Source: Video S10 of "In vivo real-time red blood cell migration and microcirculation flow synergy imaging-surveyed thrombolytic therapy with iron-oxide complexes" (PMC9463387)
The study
The authors induce a clot in a leg vessel of anaesthetised ICR mice with ferric chloride-soaked filter paper, then image vessels and red blood cells during clot formation and after clot-dissolving treatments.

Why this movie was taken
It belongs to the urokinase-alone time series (after epidermis removal, then 10 min, 1, 2, 6 and 12 h after tail-vein injection of 250 u per 25 g); this clip is the 2 h point. It is label-free capillary microscopy: 420 nm LED light, crossed polarizers, greyscale, single panel. Contrast comes from light absorption by red blood cells, so blood appears dark. No fluorescent marker is used. The camera's stated rate is 60 frames per second; the file's playback rate, clock and scale bar are not given. The first and last frames show different views, so the field shifts; how is not stated.

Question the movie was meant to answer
What is the state of the vessels and of red blood cell movement 2 h after urokinase injection?

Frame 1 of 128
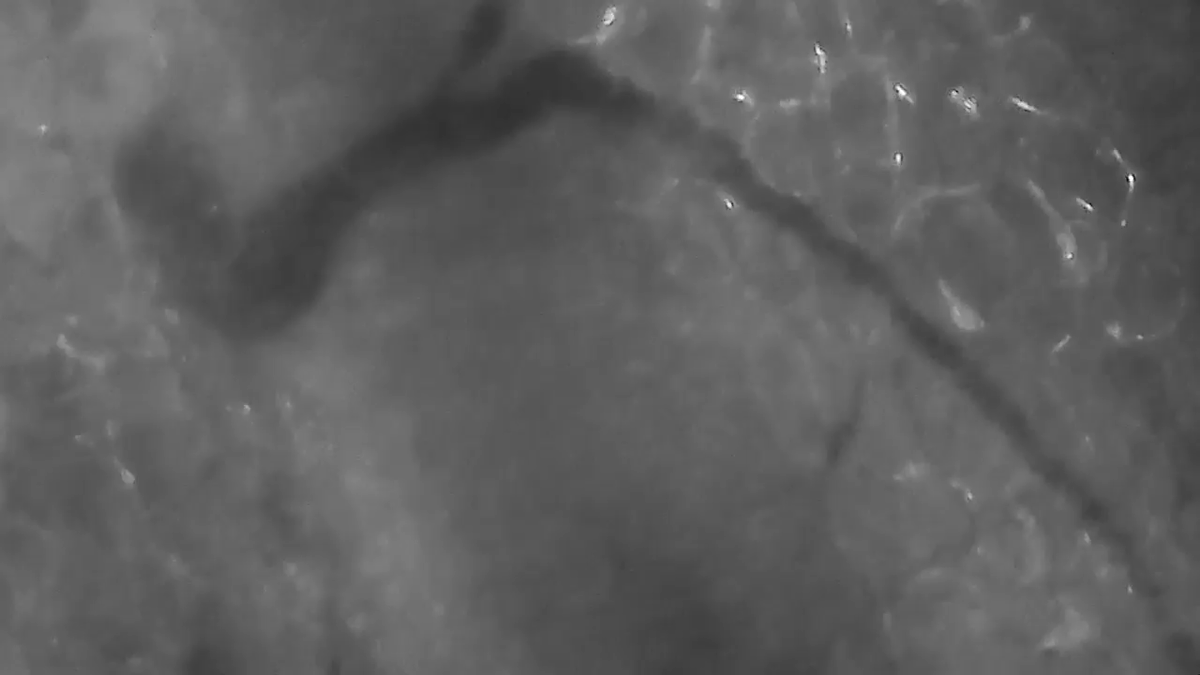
This vascular bed in the mouse leg carries red cells through a wide vessel, probably a venule, that continues into a narrower limb and takes a side branch near its bend. Haemoglobin absorbs strongly at 420 nm, so dark lumens report where red cells are. The rounded, bright-rimmed outlines beside the narrow limb are probably fat cells, whose capillaries would normally pass red cells in single file.

Ferric chloride is known to strip endothelium by oxidative injury (PMC4116643), prompting platelets and fibrin to trap red cells. Urokinase converts plasminogen to plasmin, which cuts fibrin. Because urokinase has a short half-life in other work (PMC11505899), the 2 h state probably reflects what lysis has already achieved, and any re-clotting, more than active drug. The movie tests whether red cells are moving again.

At this moment the main vessel holds a nearly continuous red-cell column through the bend and along most of the narrow limb. Near the limb's far end, beside a bright patch, the lumen tapers and pales almost to the tissue level before a dark segment resumes at the edge of view. Pale clot poor in red cells, trapped plasma, a constriction or overlying tissue could each make this gap. Filling elsewhere does not show flow, since packed, stagnant cells would look equally dark. The wide limb's blurred, blunt end may be the vessel turning out of focus or a blockage. Few capillaries are visible apart from one short dark segment, so the surrounding small vessels may be poorly filled or simply unresolved.

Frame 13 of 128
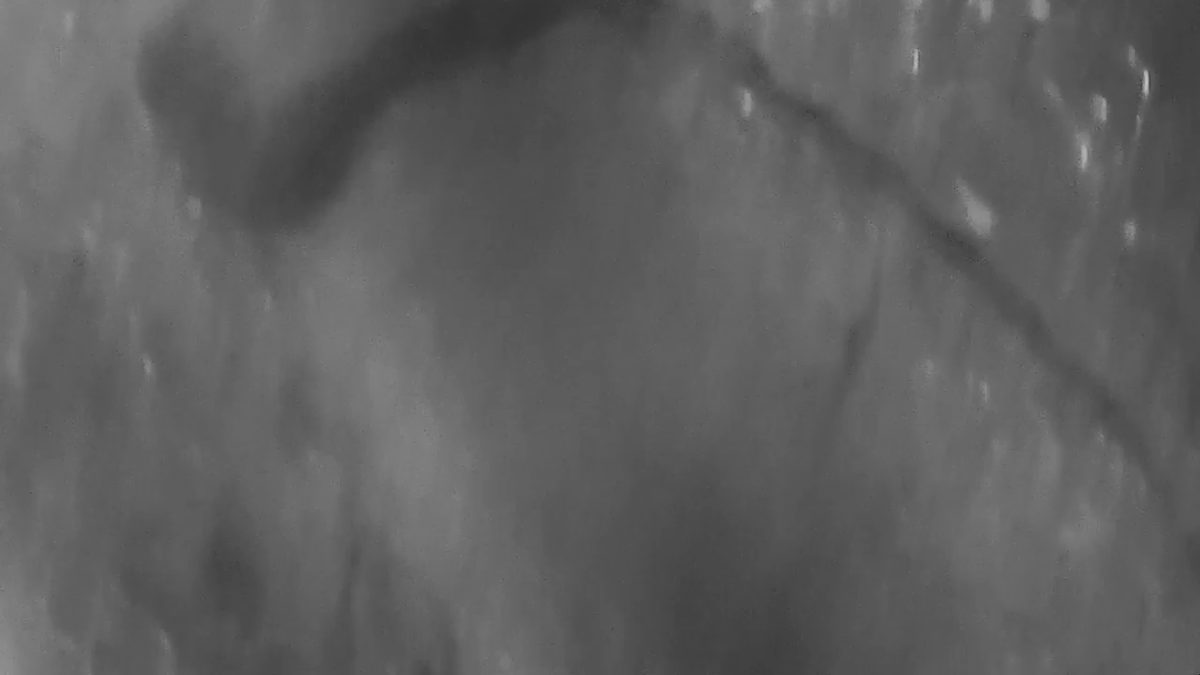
The red-cell column stays filled through the wide vessel and most of the narrow limb without a calibre change, but the pale gap near the limb's far end persists. On its far side the dark lumen restarts with a blunt, club-shaped end that keeps its place beside the bright patch. This stable break between two red-cell columns would fit pale remnant clot, trapped plasma or a constriction; a dip in depth or overlying tissue remains possible. No clearance or growth of the gap is seen.

Before the larger shifts, the light and dark stretches inside the lumen also hold still, and no plasma gap or cell cluster could be followed. That leaves flow unresolved: part of this rest is the same image repeated, and a fast, well-mixed stream would look as uniform as stagnant cells.

The fat cells, vessels and short capillary segment jitter sideways together, then shift rapidly as a unit. This is tissue or stage displacement, not blood movement. The smear along that motion makes the capillary look longer, so it is not evidence of refilling.

The wide limb's blunt end now looks more like a hairpin bend: a fainter, blurred limb joins it and moves with it. The vessel probably dives deeper there, which weakens the blockage reading without excluding a clot.

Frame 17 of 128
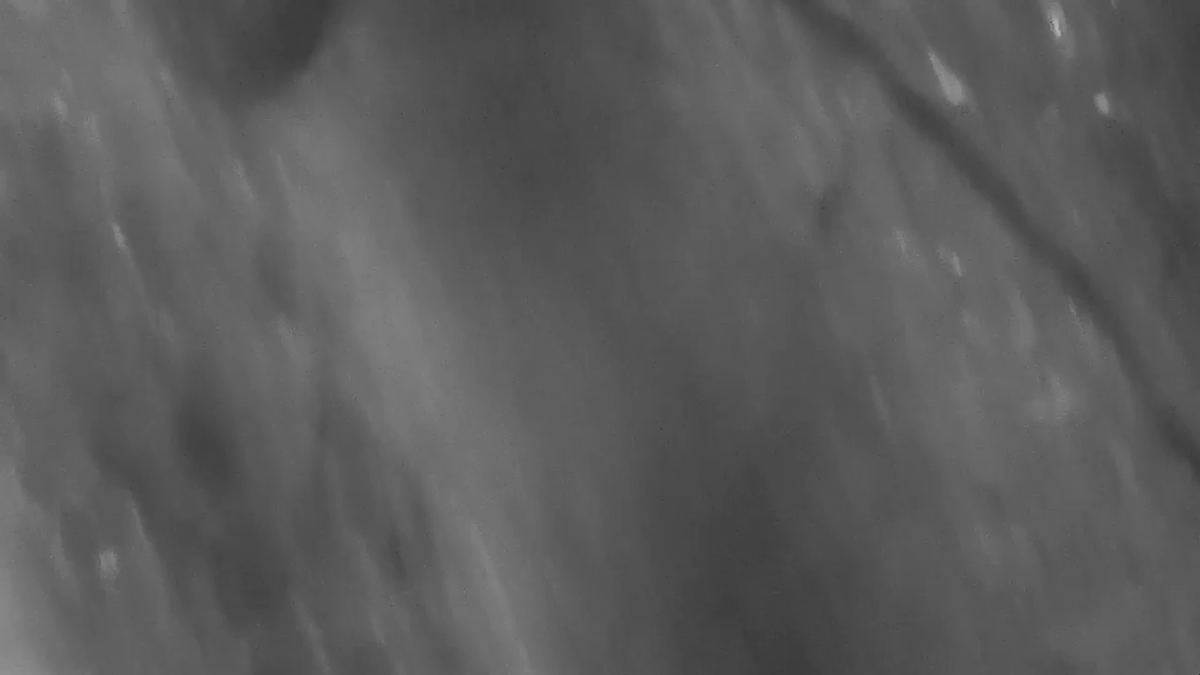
The red-cell column still fills most of the narrow limb, and the displacement brings in more of the dark segment on the far side of the pale gap. The gap remains: as the tissue slows, the lumen fades almost to tissue level and then restarts at the same blunt end beside the bright patch. When the motion runs nearly along the limb, smear draws dark lumen from both sides into the gap and makes it look partly bridged, so this is not refilling or lysis. Filling alone cannot tell whether urokinase restored flow: no plasma gap or cell cluster can be followed inside the lumen, and motion blur would hide one.

The bend, the narrow limb, the capillary and the bright-rimmed cells travel together, slowing briefly and then speeding up, so the tissue or stage is still moving. During the slower phase, the capillary shrinks back to a short dark segment, supporting the earlier view that its lengthening was smear rather than refilling. The two wide limbs meet in a smooth, dark curve before leaving view, further favouring a hairpin vessel over a blocked end, though a red-cell-rich clot could look equally dark.

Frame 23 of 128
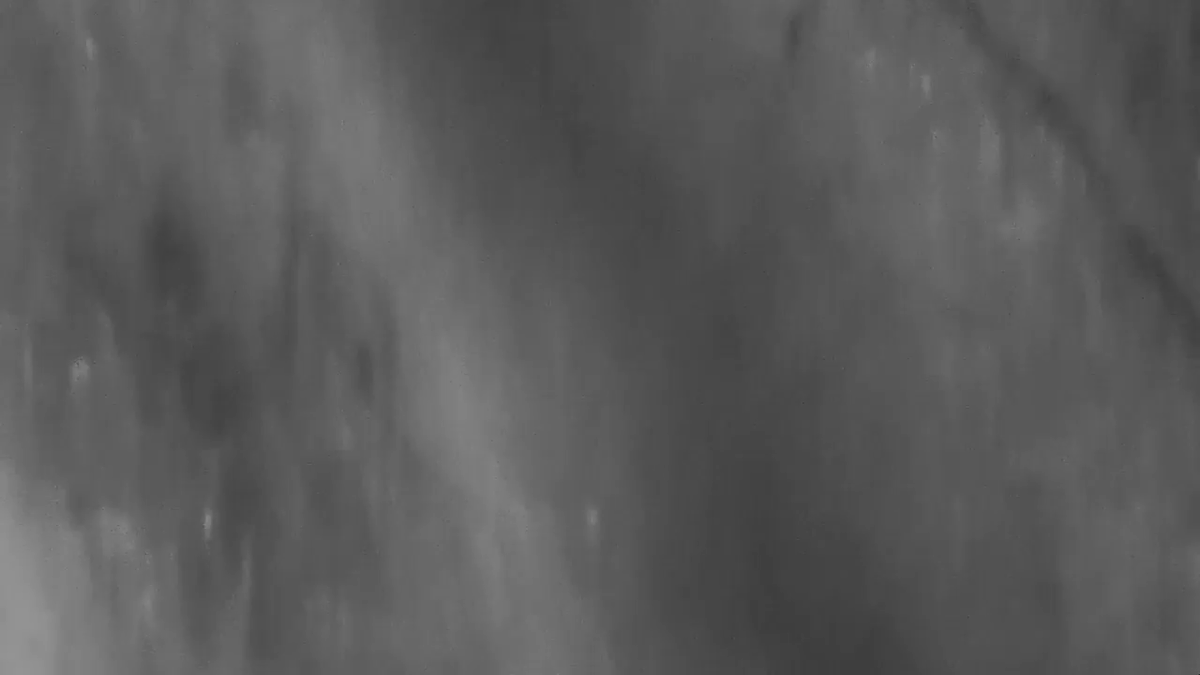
The narrow limb holds red cells on both sides of its pale gap, but its flow state remains unresolved. The darker stretch near the limb's far end is the column beyond that gap; it keeps its place relative to neighbouring tissue across the interval, so it is not a visibly drifting cell cluster. Cells held beside remnant clot would fit, as would a lumen that returns to focus there. Smear running nearly along the limb pales the column and blurs the gap, so neither clearance nor refilling can be read from it.

The whole bed creeps and then appears to stop, but that stop is one image repeated, so it says nothing about whether cells were moving. It then lurches faster in the last two frames, carrying the hairpin bend out of view. Two small dark ovals and the broad, diffuse dark band travel with it. They probably lie in deeper tissue, the band perhaps a large blood-filled vessel, though deep muscle or shading could also look like this. Without sharp walls, neither its patency nor any effect of urokinase can be judged.

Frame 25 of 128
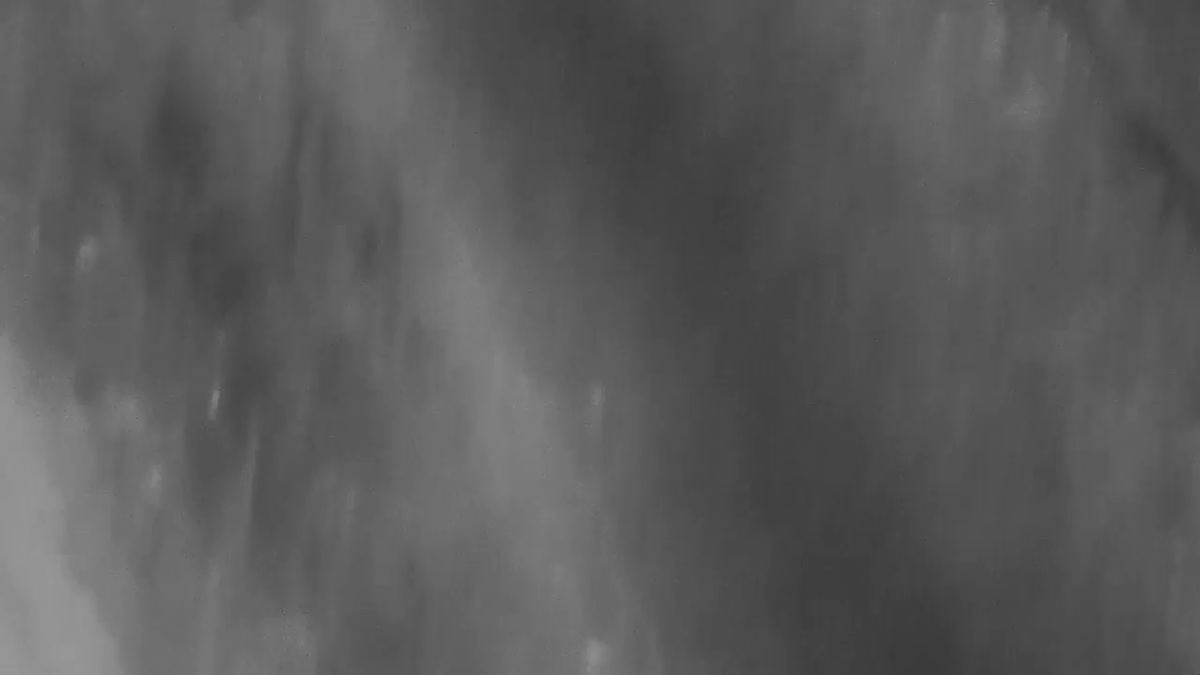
The vessel bed shows no identifiable change in filling or flow; the tissue or stage is still moving, faster in the second step than the first. The dark ovals, bright spots and narrow limb shift together by similar amounts, so this is not red-cell transport. The short capillary leaves view, and its loss says nothing about perfusion.

The darker stretch of the narrow limb again keeps its place beside neighbouring tissue, strengthening the case against a drifting cell cluster. The paler lumen next to it lies where the gap was already plain in sharp views, so smear alone does not explain it, although smear lowers the contrast further. Pale clot, trapped plasma, a constriction or a dip in depth remain possible.

The broad diffuse band seems to slide sideways only because it runs obliquely to the displacement; it shows no clear widening or drainage. More of a pale area beyond the ovals comes into view, probably blood-poor or strongly scattering tissue. Neither urokinase-driven reopening nor persistent clot can be judged here.

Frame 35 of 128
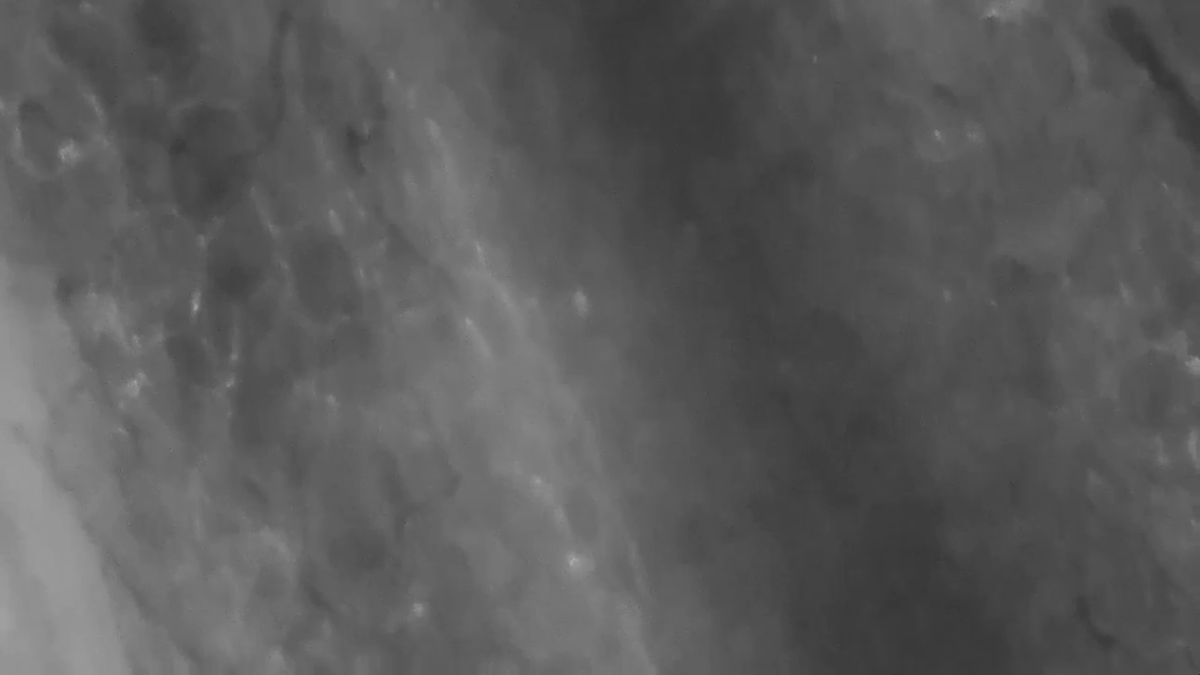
The narrow limb again shows its pale gap as the blur falls: the last of the nearer column fades, and a very dark segment begins beyond it at a sharp, blunt, club-shaped end. That end keeps its shape and place beside neighbouring tissue, even as the nearer side leaves view. Red cells held against pale remnant clot or a constriction would look like this; an overlying strand or a vessel rising into focus could also do so.

After a quick shift the tissue only creeps. The apparent full rest is one image repeated, so the lack of movement inside the lumen there is no test of flow.

The dark ovals I placed in deeper tissue now look like closely packed, bright-rimmed cells, probably fat cells rather than blood. A thin dark line curves around one of them and is probably a capillary, since fat cells are typically wrapped by such vessels. It becomes clearer as blur falls, so this is not evidence of refilling.

Bright strands beside the broad diffuse band are probably birefringent collagen, hinting at a connective-tissue sheath. The band itself neither drains nor widens, and whether it is vessel or muscle remains open.

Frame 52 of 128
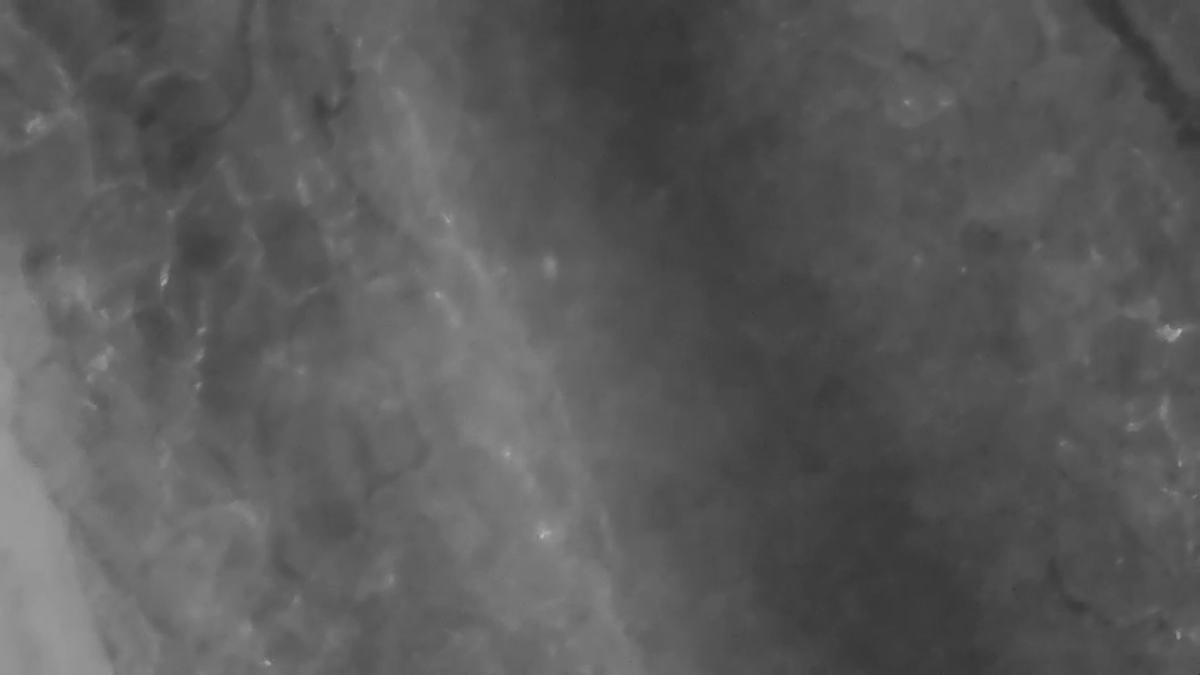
The tissue settles, and the visible part of the narrow limb holds an unbroken red-cell column with no visible internal movement. After one quick shift and a short sideways drift, the fat cells and vessels stay almost in place, giving the fairest view of flow so far. Slight light and dark differences along the lumen stay fixed beside the tissue, and no plasma gap or cell cluster travels along it. Stagnant or clotted red cells would fit, but so would cells moving too fast to follow, with the fixed pattern coming from depth, wall or overlying tissue.

As more of the limb comes into view, it remains dark, and its edge is uneven. Adherent cells or remnant clot could roughen it, as could wall folds or crossing capillaries. The pale gap and the blunt end beyond it have left view, so whether they mark a real stop remains untested.

The fat-cell borders sharpen, and the thin dark capillary still curves around its cell, supporting fat tissue with some red cells in its capillaries. No cell passage is resolved there. The broad band is unchanged, so neither reopening nor re-clotting is seen.

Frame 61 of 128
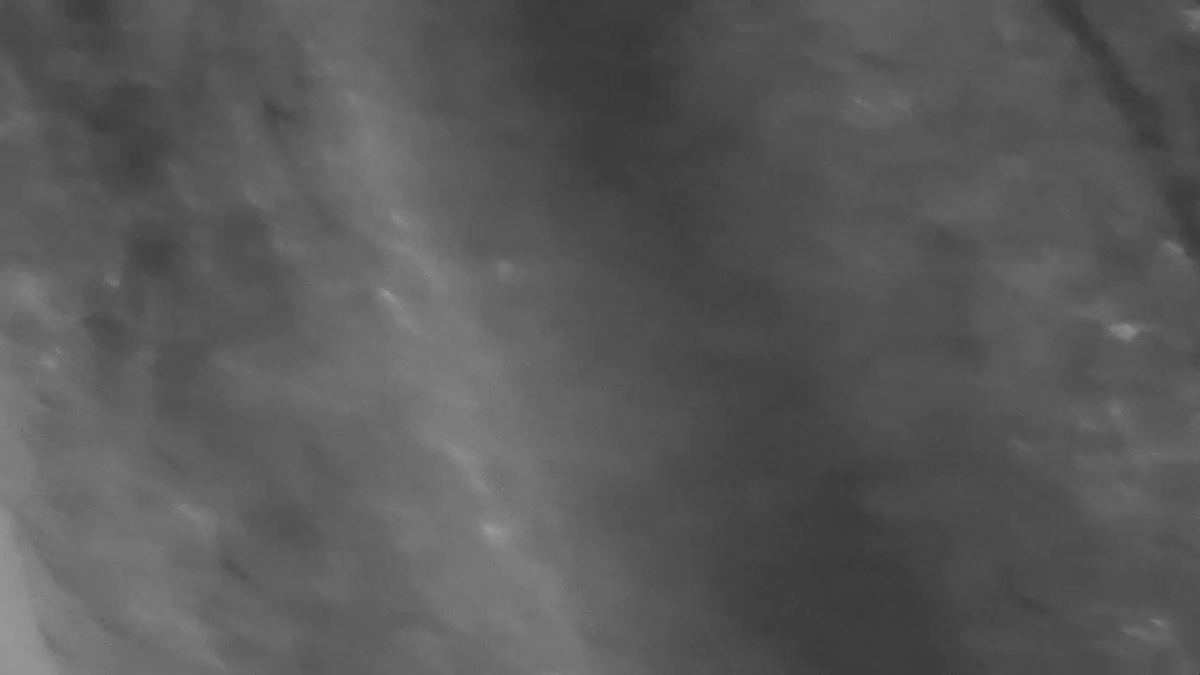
The vessel bed rests almost still for most of this interval, and its red-cell filling does not change. Fat cells, capillaries and the narrow limb creep slightly sideways as one. In this quiet spell the limb stays dark, its uneven edge holds its shape, and no plasma gap or cell cluster is seen travelling along it. This again fits stagnant or clotted cells, but also packed cells moving too fast to follow.

The whole tissue then lurches the same way. Displacement so far has carried it mostly one way along the leg, which fits repositioning of the leg or stage better than a breath, which should swing back. The fat-cell borders and curved capillary fade through motion smear, not loss of perfusion.

The shift exposes more of the narrow limb: just beyond the part seen before, a short paler stretch separates it from another dark segment. This may be a local red-cell-poor gap, perhaps beside remnant clot, but a dip out of focus, overlying pale tissue or smear would look similar. The dark segment beyond makes a complete dead end less likely, without showing flow.

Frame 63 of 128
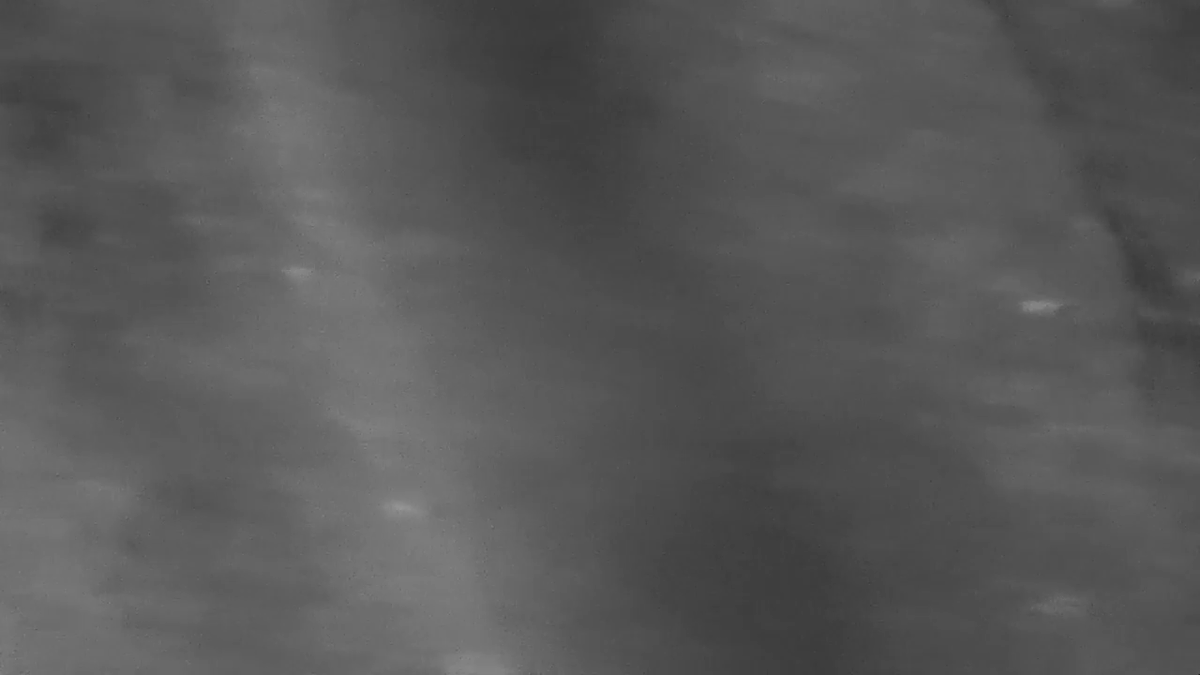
The narrow limb appears to branch, or be crossed by another vessel, just beyond the paler stretch, as the moving tissue brings more of it into view. Beyond that stretch its dark segment widens, and one arm seems to turn away from the limb while a fainter one continues onward. Red cells probably fill this junction, offering a possible route around a local clot, but pale strands over it and the motion smear could create a false fork.

The paler stretch looks partly bridged by a thin dark line. This weakens my suggestion of a red-cell-poor gap, although smear can bridge a real gap and is no sign of refilling.

The bright strands, deep band and limb all move the same way, and faster in the second step, so this is tissue or stage displacement. The limb's thinner, fainter look therefore does not show clearance by urokinase, and red-cell flow cannot be judged.

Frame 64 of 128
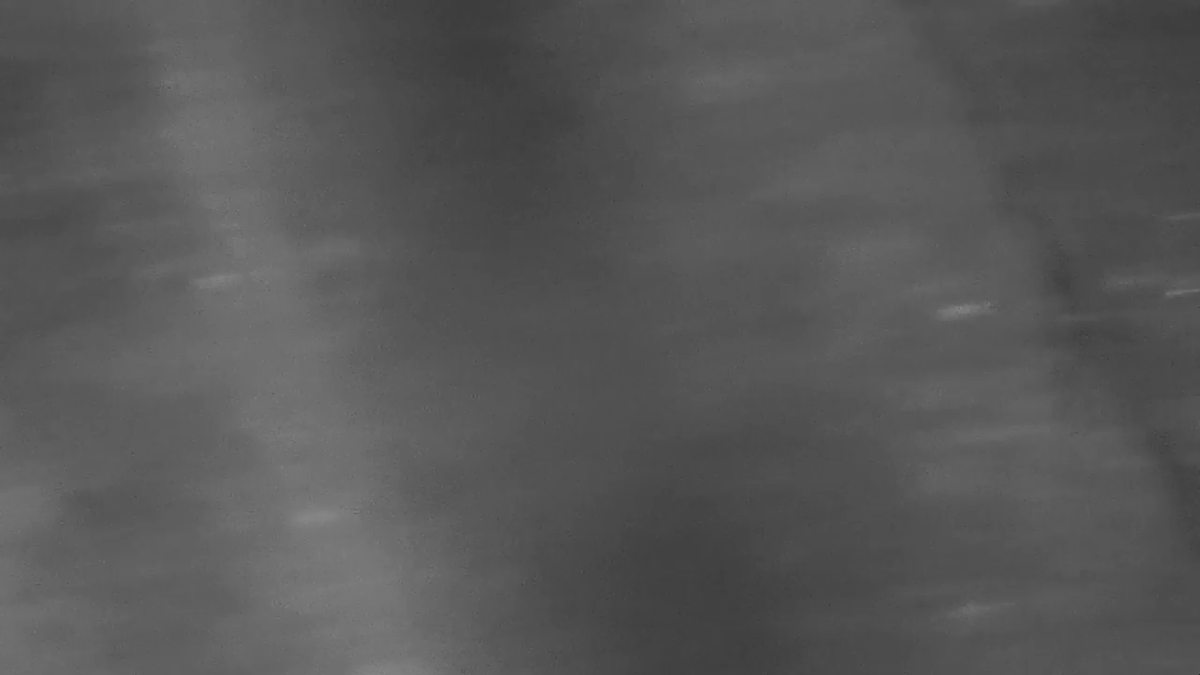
The narrow limb evidently carries red cells beyond the widened junction. As the tissue shifts, a further dark stretch comes into view, running in roughly the same oblique direction. A fainter portion lies between it and the junction; fewer red cells, a dip in depth, or smear across pale tissue could each explain that. Red cells on both sides weaken the idea that the vessel simply ends there, but clotted cells would be just as dark, so this does not show flow restored by urokinase.

The fork I suggested is now less secure: the arm that seemed to turn away may be the limb's own continuation, bending before it resumes its course, and no distinct second branch can be followed.

The bright collagen-like strands, deep band and limb move the same way by similar amounts, so this is still tissue or stage displacement. The limb's paler, softer look comes with stronger motion smear and is not evidence of clearance.

